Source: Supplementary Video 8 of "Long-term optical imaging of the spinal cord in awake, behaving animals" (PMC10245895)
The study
The authors implant a chamber and clear window over the lumbar spinal cord of mice, image fluorescent cells through it in awake animals, and develop software to correct for movement of the cord.

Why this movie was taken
It compares ways of registering one recording of spinal cord projection neurons in a Phox2a-Cre; Ai162 (GCaMP6s, a calcium sensor); Ai9 (tdTomato) mouse. Four panels, left to right: Raw (uncorrected), TurboReg (rigid registration), NoRMCorre, and LD-MCM (the authors' method for large displacements: features tracked by deep learning serve as control points, followed by rigid registration). The image is greyscale fluorescence. Coloured dots are software marks, not fluorescence: they show features, chosen from the vasculature, tracked with DeepLabCut in each panel. Black bars are areas with no usable data. The frame interval, playback speed and scale are not given for this movie.

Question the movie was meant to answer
How do the position of the tissue and of the tracked features behave over time in the raw recording and after each correction method?

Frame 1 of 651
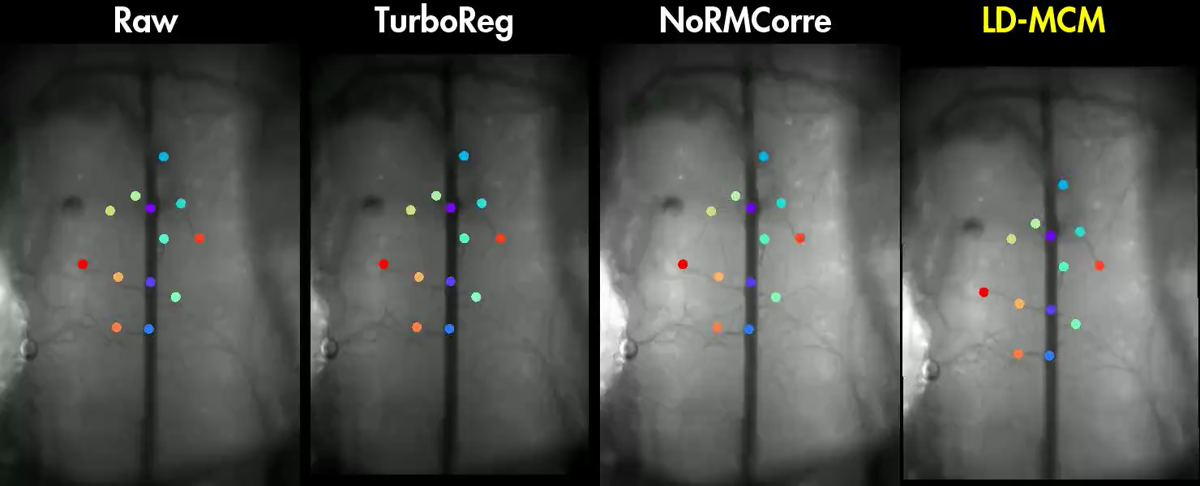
We are looking down through the window onto the dorsal lumbar spinal cord of a mouse. The large dorsal vein runs along the midline, and finer vessels branch from it across both halves of the cord. Blood absorbs light and carries no label, so the vessels stand out dark against the tissue's diffuse fluorescence. Phox2a-Cre directs GCaMP6s and tdTomato to projection neurons, which in other work belong largely to the anterolateral system carrying pain, itch and temperature signals to the brain. GCaMP6s brightens when calcium rises during firing. A few faint bright points beside the midline may be labelled cell bodies, but this view cannot confirm that or show activity.

The cord is soft and sits in fluid inside a flexible spine, so posture, stepping and breathing can slide or bend it. A neuron carried out of place could then mimic a calcium change. The movie tests whether vessel landmarks, anchored in the tissue, can recover its position.

At this moment the vessels are sharp and the tracked points lie on or near the midline vein and its branches in the same arrangement in every panel, with no obvious distortion. The LD-MCM view sits lower as a whole, which reflects its alignment reference rather than a displaced cord. One frame cannot show motion, so this is our baseline.

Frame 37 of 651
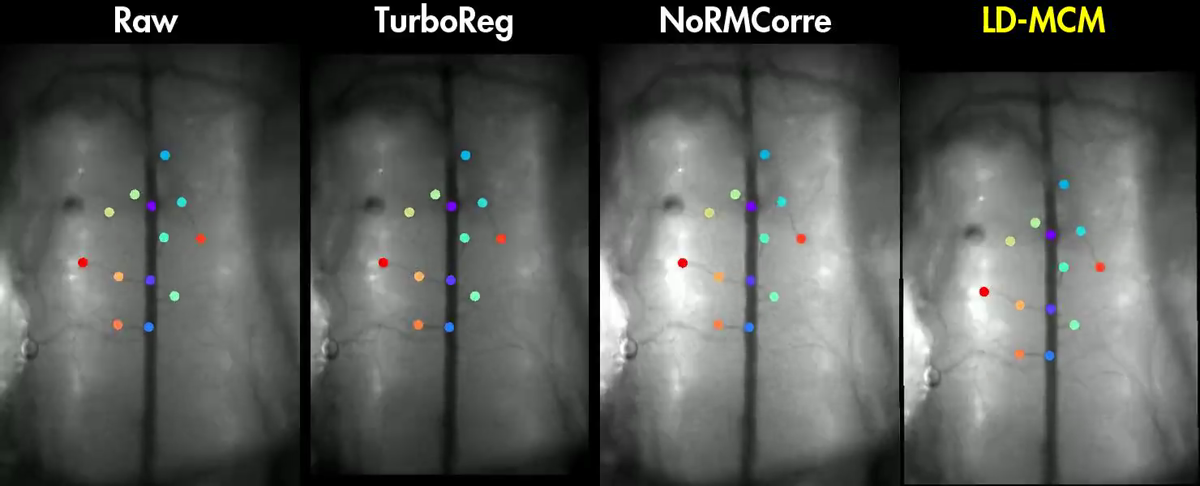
Labelled projection neurons on one side of the cord have probably just become active together, and the opposite side is starting to follow. A lengthwise, patchy band brightens abruptly on the side bearing the round dark patch, late in the interval and in all four panels. In the last frame or two the opposite half also begins to brighten, more weakly. A faint point already present on the patch side brightens in place, which supports my earlier guess that it is a labelled cell. The vessels stay sharp and close to baseline, so sliding tissue is a poor explanation; a GCaMP6s calcium rise fits better. The diffuse glow is probably out-of-focus cell bodies, dendrites and axons in the superficial dorsal horn. A sensory input could drive it, but no stimulus is shown, and a focus or blood-volume change cannot be excluded.

Just before the glow, the cord makes a small slide along its long axis, and the rise begins as it slides back, so movement and activity may be linked. The landmarks move with the cord in Raw, TurboReg and NoRMCorre, but LD-MCM holds them nearly still while its image borders shift to compensate.

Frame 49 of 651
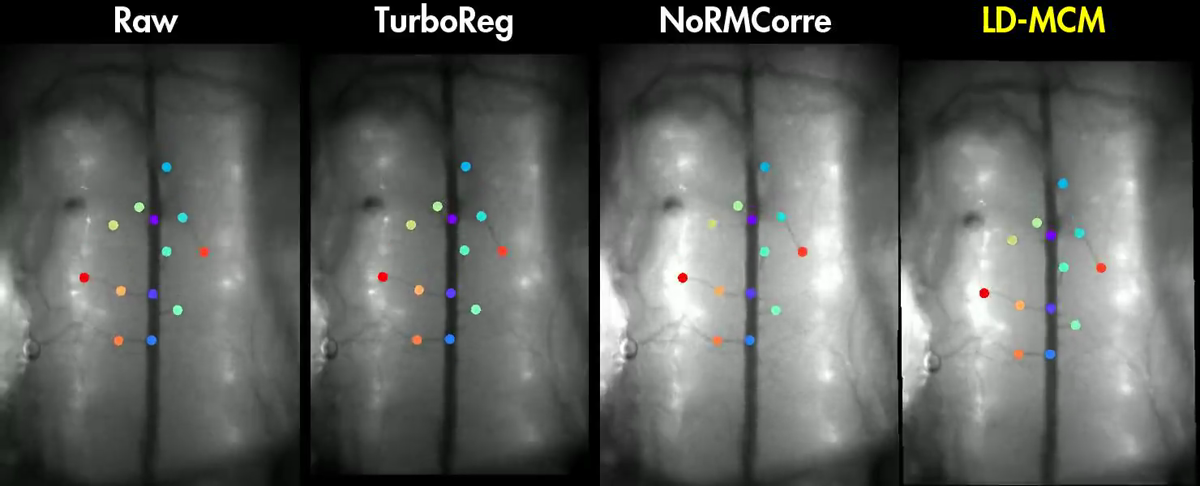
Projection-neuron activity has probably become bilateral. A patchy lengthwise band of GCaMP6s signal now brightens strongly in the opposite half, lateral to the midline, while more patches appear on the first side, whose glow is already near its plateau. The new band keeps rising while the cord is nearly still, and its patches then persist at the same places relative to the vessels, so calcium entry fits better than tissue carried into view. Shared sensory or descending drive is a possible cause.

After a slight drift one way, the cord then slides the other way along its axis, farther than before. Activity builds before this larger slide but just after the smaller one, so a reflex, a voluntary movement or feedback from movement might link them; behaviour is not shown. The round dark patch and the circular object at the edge stay put in Raw while the vessels move, so they probably lie on the window or overlying tissue, not the cord. Such static features may mislead TurboReg and NoRMCorre, which leave most of the lengthwise slide uncorrected; LD-MCM holds the vessels nearly still.

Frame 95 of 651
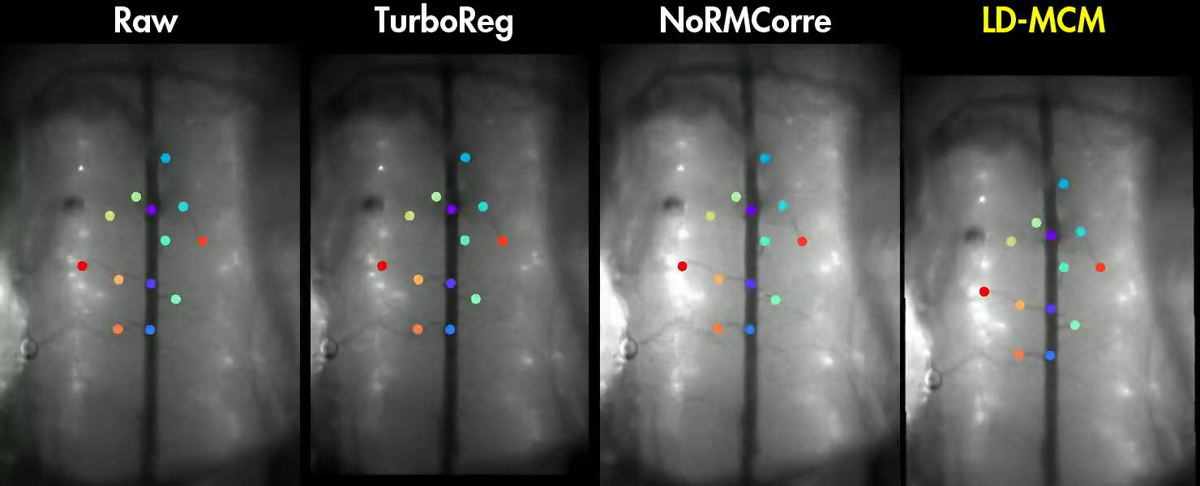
Projection-neuron activity is probably subsiding while the cord keeps moving. The bilateral diffuse glow holds through the first half of the interval, then fades. By the end it is clearly weaker in both halves, though discrete points remain at fixed places relative to the vessels. This fits calcium being cleared from neurons and their processes as firing falls, with GCaMP6s itself slow to dim. The point ahead of the round patch is now several times clearer than at the first frame, although the cord has returned to almost the same position. Shading by the patch cannot explain that, so this cell is probably still active; a focus change could also sharpen it.

In Raw, the cord slides along its axis, reverses past its starting position, partly returns and pauses, then slides the first way again. Repeated reversals suggest movement or posture changes, but no behaviour is shown. NoRMCorre largely follows Raw, and TurboReg briefly makes the reversal larger. LD-MCM keeps its landmarks nearly fixed, but twice the fine vessels on the patch side jump off them by about the width of the dorsal vein and return by the next sampled frame. The round patch shifts against the landmarks, strengthening the view that it is not attached to the cord.

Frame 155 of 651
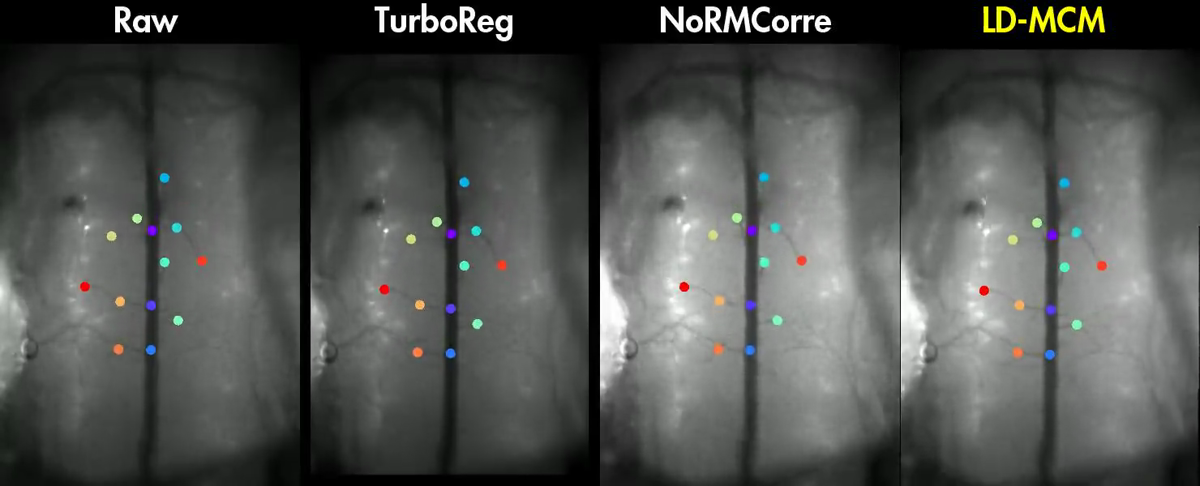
Projection-neuron activity probably keeps declining: the patchy glow lateral to the midline weakens in both halves and is faint by the end, as expected while calcium is cleared. After a near pause, the cord makes one slow, sustained slide along its axis, quickening late in the interval; this fits a gradual posture change better than a step or breath.

That slide carries the labelled cells beneath the round dark patch. With the vessels held still in LD-MCM, a point beside the patch emerges as the patch moves off it, while the bright point ahead dims as the patch reaches it. Shading could therefore mimic one neuron activating and another falling silent, a false signal that alignment alone cannot remove. It also confirms that the patch lies above the cord.

NoRMCorre follows the slide and TurboReg slightly enlarges it. One landmark creeps along its vessel toward the midline while its neighbours hold, so tracking slip is likelier than local stretch.

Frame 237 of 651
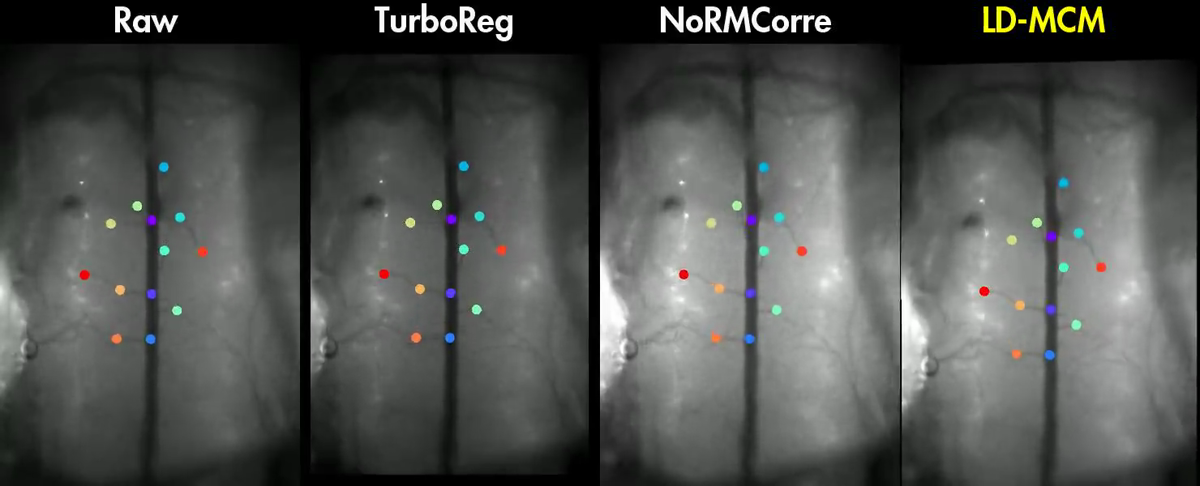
The cord slides back toward its starting position, goes part of the way out again, and then drifts slowly back. In Raw the first return removes about half of the earlier displacement; after the partial outward slide, the rest of the interval is a gradual drift toward baseline broken by a brief outward step, with another beginning at the very end. This fits a posture being relaxed rather than held; behaviour is not shown.

The reversal also tests the shading idea. With the vessels held still in LD-MCM, the point ahead of the round patch brightens as the patch moves away from it, dims when the cord slides out again, and recovers on the return, while the point on the other side stays clear until the patch edge comes close to it. Brightness that follows patch position this closely is probably optical, not alternating firing. Elsewhere, projection neurons show no clear new wave; the diffuse glow weakens a little on the patch side late in the interval, and lateral points persist on the other.

The slipping landmark moves along its vessel and back with the cord while its neighbours hold, supporting position-dependent tracking error. TurboReg exaggerates the reversal and NoRMCorre follows Raw. LD-MCM stays steady, ending with a slight tilt from cord rotation or fitting error.

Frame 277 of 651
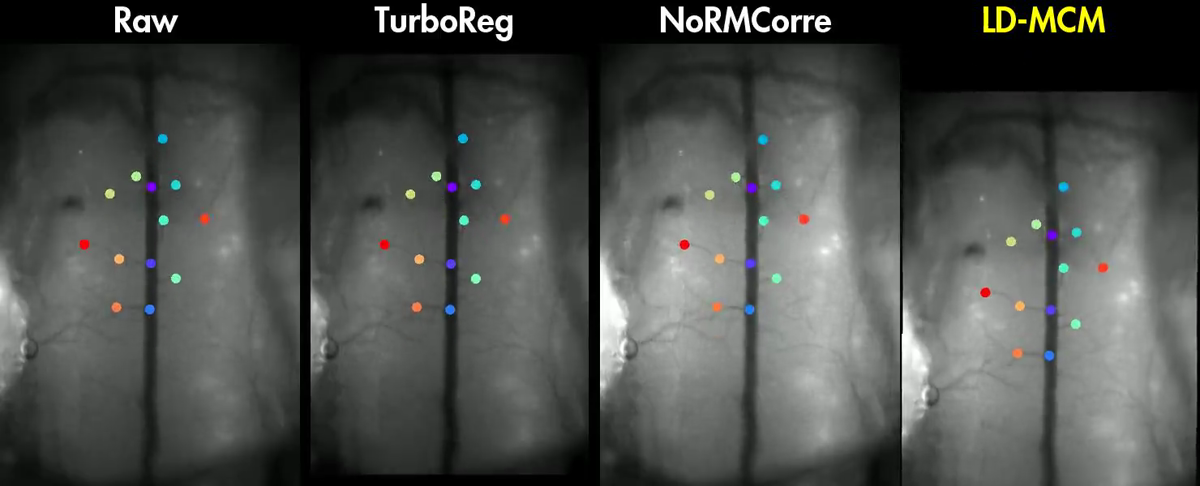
The cord first slides farther out along its axis and nearly pauses there, then reverses in one large sustained slide that passes its starting position and ends displaced on the other side. A substantial change in spine posture fits, though behaviour is not shown.

The paired points beside the round patch again follow its position: only the near one is clear while the cord is farthest out, and both are visible as the cord passes back through its earlier position, which supports shading. At the end of the reversal, however, shading no longer suffices: the near point stays dim even once the patch has passed it, and the lengthwise patches farther along that half fade. Falling GCaMP6s signal could contribute, but a fine vessel across the midline also loses contrast while others stay clear. The cord has therefore probably tilted or changed depth, moving some cells out of focus, which in-plane alignment cannot restore.

TurboReg and NoRMCorre leave nearly the whole slide uncorrected, while LD-MCM holds the vessels nearly fixed. The slipping landmark creeps back toward the midline as its vessel fades, so weak contrast may add to its error.

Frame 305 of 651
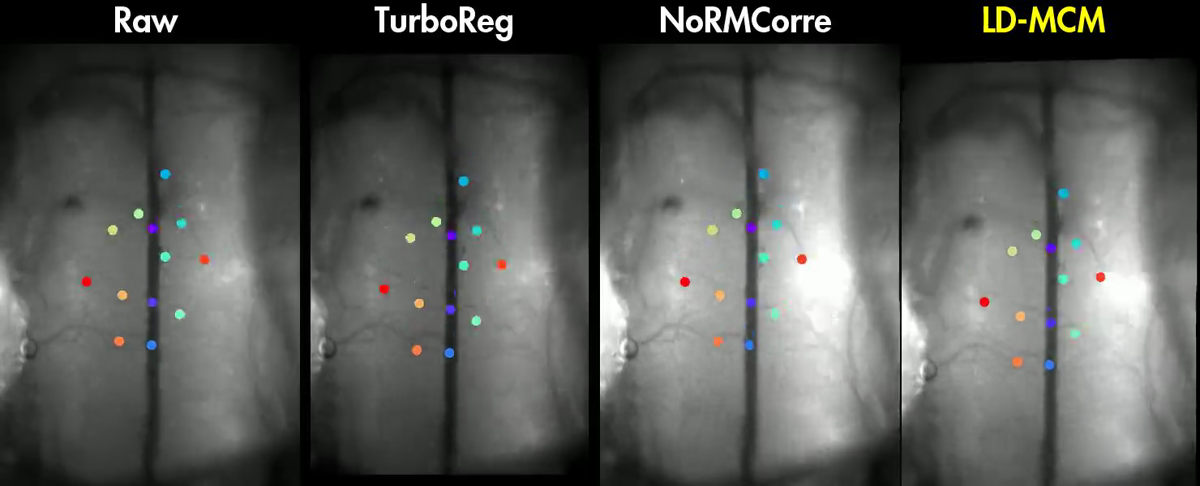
Projection neurons opposite the round patch have probably just fired together strongly, the most intense burst so far. For most of the interval the cord holds its displaced posture and the GCaMP6s signal barely changes. Near the end the cord jumps back along its axis by between two and three widths of the dorsal vein, past its starting position, with almost no glow yet. Only then does the opposite half brighten along its length, while the patch side changes much less. The glow centres on the lateral cluster that was already bright, suggesting that activity built around these cells and their processes, and a fine vessel now stands out against it. Refocusing may contribute, but such strong one-sided brightening in all panels favours calcium entry.

Sensory feedback from the movement, or drive that produced it, could explain the burst. The slide is visible first, but GCaMP6s rises slowly, so firing could still have begun before the slide; behaviour is not shown.

NoRMCorre leaves the slide uncorrected and TurboReg slightly enlarges it. LD-MCM removes most of it, but first the vessels overshoot their landmarks by about a vein's width, and then the vessels return while the landmarks are off by a similar amount. Landmark tracking therefore fails for a moment when the cord moves fastest.

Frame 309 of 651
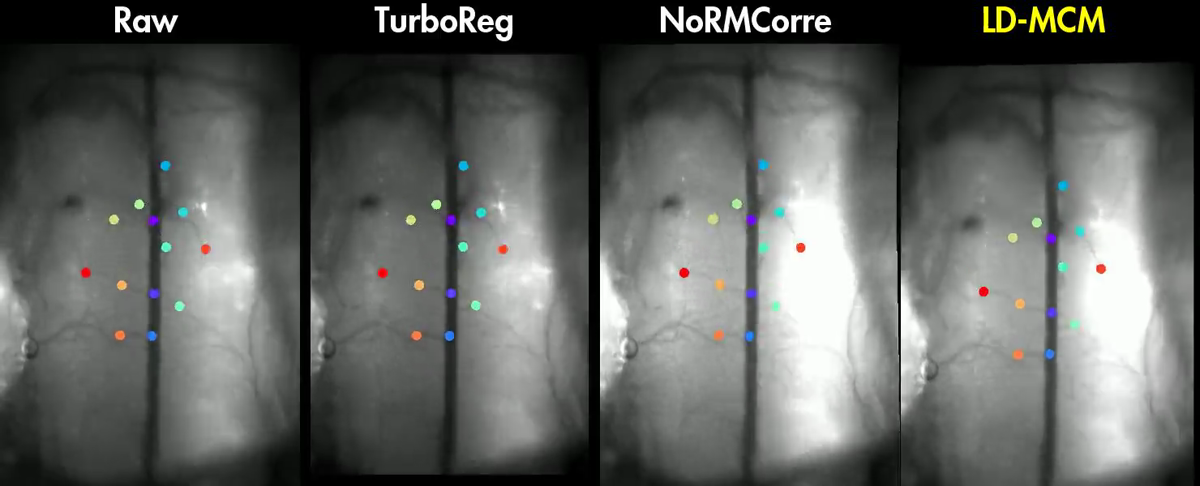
Projection neurons opposite the round patch keep recruiting calcium signal while the cord merely bounces. After the large slide the cord overshoots and moves back and forth by less than one vein width, and throughout these opposite movements the glow keeps intensifying and spreading lengthwise from the lateral cluster. A rise that ignores the direction of movement strengthens the case for a true burst, as expected if GCaMP6s is still binding calcium in neurons and their processes. Near the branching vessel, compact bright points stand out, probably active cell bodies, though sharper vessels show that refocusing contributes.

The uniformly white area in NoRMCorre and LD-MCM is display saturation and hides individual cells; Raw and TurboReg show a structured rise within their display range. The patch side brightens only slightly.

In LD-MCM the landmarks drop back onto the vessels, recovering from their brief error, and the vessels hop off them once more before realigning, while the round patch stays put. TurboReg's landmarks jump farther than Raw's.

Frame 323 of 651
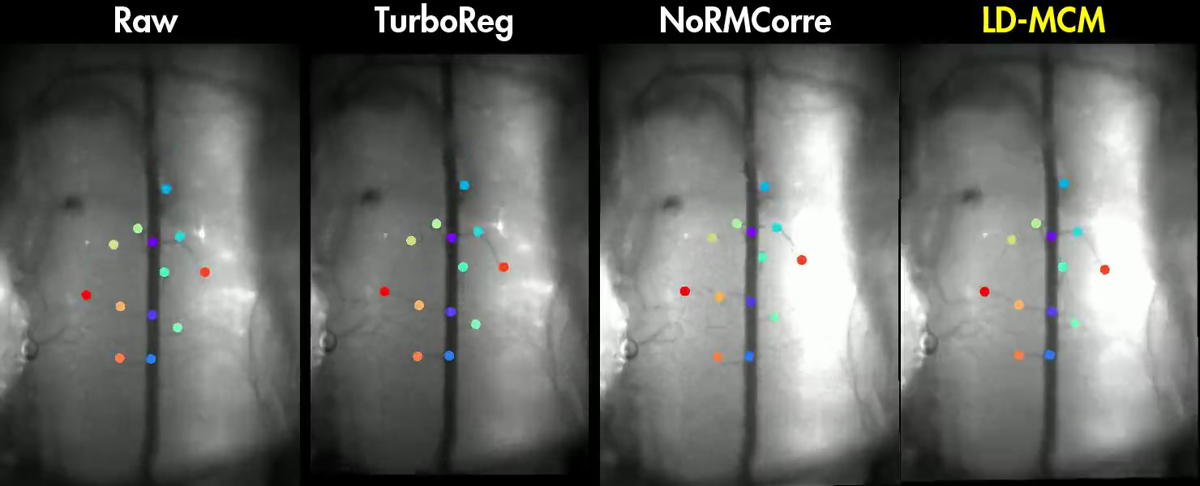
Projection neurons opposite the round patch keep a strong GCaMP6s signal, and it spreads farther along the cord while the tissue is nearly still apart from one brief twitch. The lateral cluster reaches its peak and is just starting to dim when the cord slides rapidly along its axis, past its starting position to the farthest point yet on that side. Activity leading this movement would fit sensory input that evokes a postural reaction, but no stimulus or behaviour is shown, and the burst itself appeared just after the previous large slide, so it could equally be an after-effect of that one. The dimming begins before the slide, so early calcium clearance explains its start better than a depth change. The fine vessel crossing the midline sharpens while the branching vessel on the patch side softens, which suggests some tilt.

In Raw, the landmarks move almost equally, so the cord slides largely as a unit. NoRMCorre shifts the central landmarks less than those at either end, compressing one stretch of cord and lengthening another, so this apparent strain is probably artificial. TurboReg leaves most of the slide; LD-MCM holds the vessels nearly fixed again, except during the twitch.

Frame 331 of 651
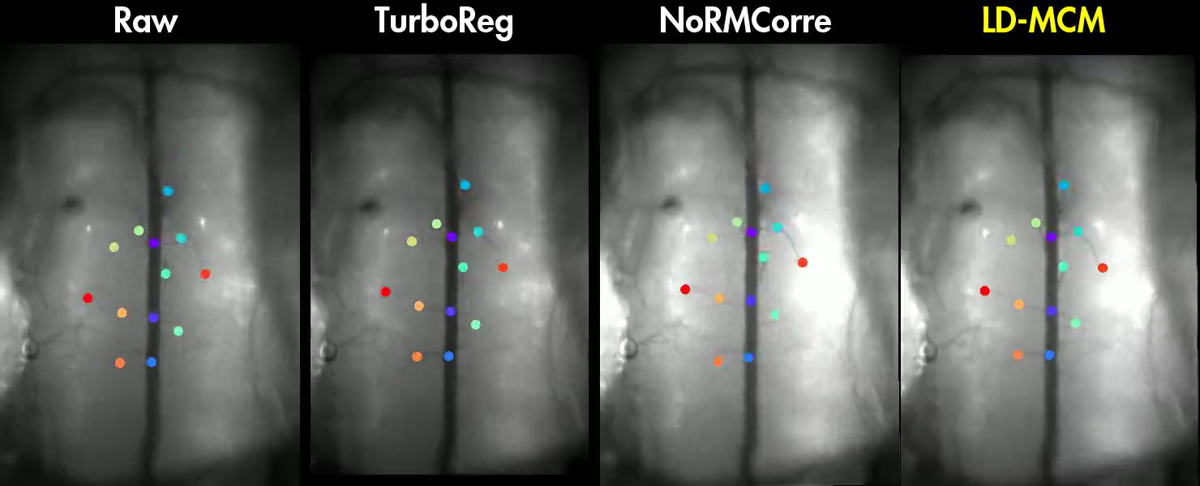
Projection-neuron activity is probably shifting sides: the burst opposite the round patch starts to decline, then the patch side brightens. The first half dims progressively while the cord makes only small movements, consistent with calcium clearance, although its lateral cluster stays bright. Late in the interval, the patch side abruptly gains diffuse signal and compact points as the cord slides back along its axis. The two points flanking the patch now brighten together instead of swapping, so shading alone cannot explain this. Calcium entry fits, perhaps from movement-related drive or feedback, but the simultaneous slide means refocusing could contribute.

In Raw, bright cells on both halves travel with this slide while the landmarks barely follow, so the dots lag or mistrack and understate the movement. TurboReg and NoRMCorre show the same mismatch; LD-MCM keeps cells and landmarks nearly fixed. NoRMCorre also briefly opens gaps across the midline vein, supporting artificial strain from its warping rather than stretched cord.

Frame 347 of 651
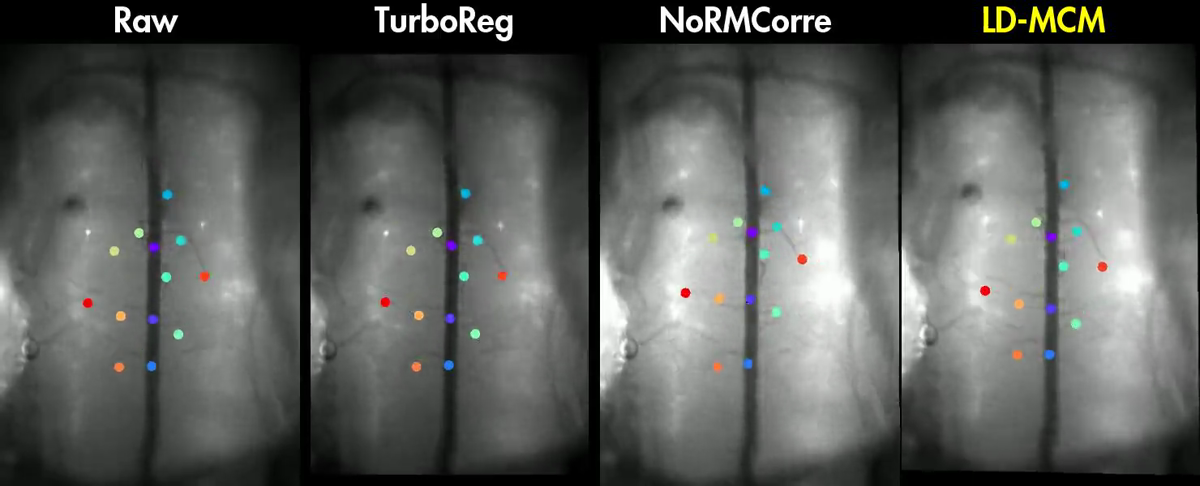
The projection-neuron burst is probably passing its peak on both sides, with the patch side lagging. The half opposite the patch keeps dimming throughout. The patch side brightens further for about the first third of the interval, holds briefly, then fades but ends above its starting level. This staggered rise and fall favours separate GCaMP6s transients over a focus change shared by the whole cord. As the diffuse glow recedes, compact points and fine vessels re-emerge opposite the patch. The points are probably cell bodies that had been masked by out-of-focus processes and display saturation.

The cord jerks back and forth along its axis once early, and again at the end, by about a vein's width or more each time; between these jerks it only drifts. Stepping or a postural adjustment is possible, though behaviour is not shown. LD-MCM misses all of them: the branching vessel and its bright neighbouring cell lie to one side of their landmarks in the early jerk, then to one side and the other in the late one, while the dots stay nearly fixed. In Raw too, the dots fail to follow these jerks, so brief movements escape the landmark tracker. Stable landmarks therefore do not guarantee stable cells. NoRMCorre's gaps repeatedly reopen and close, again artificial strain.

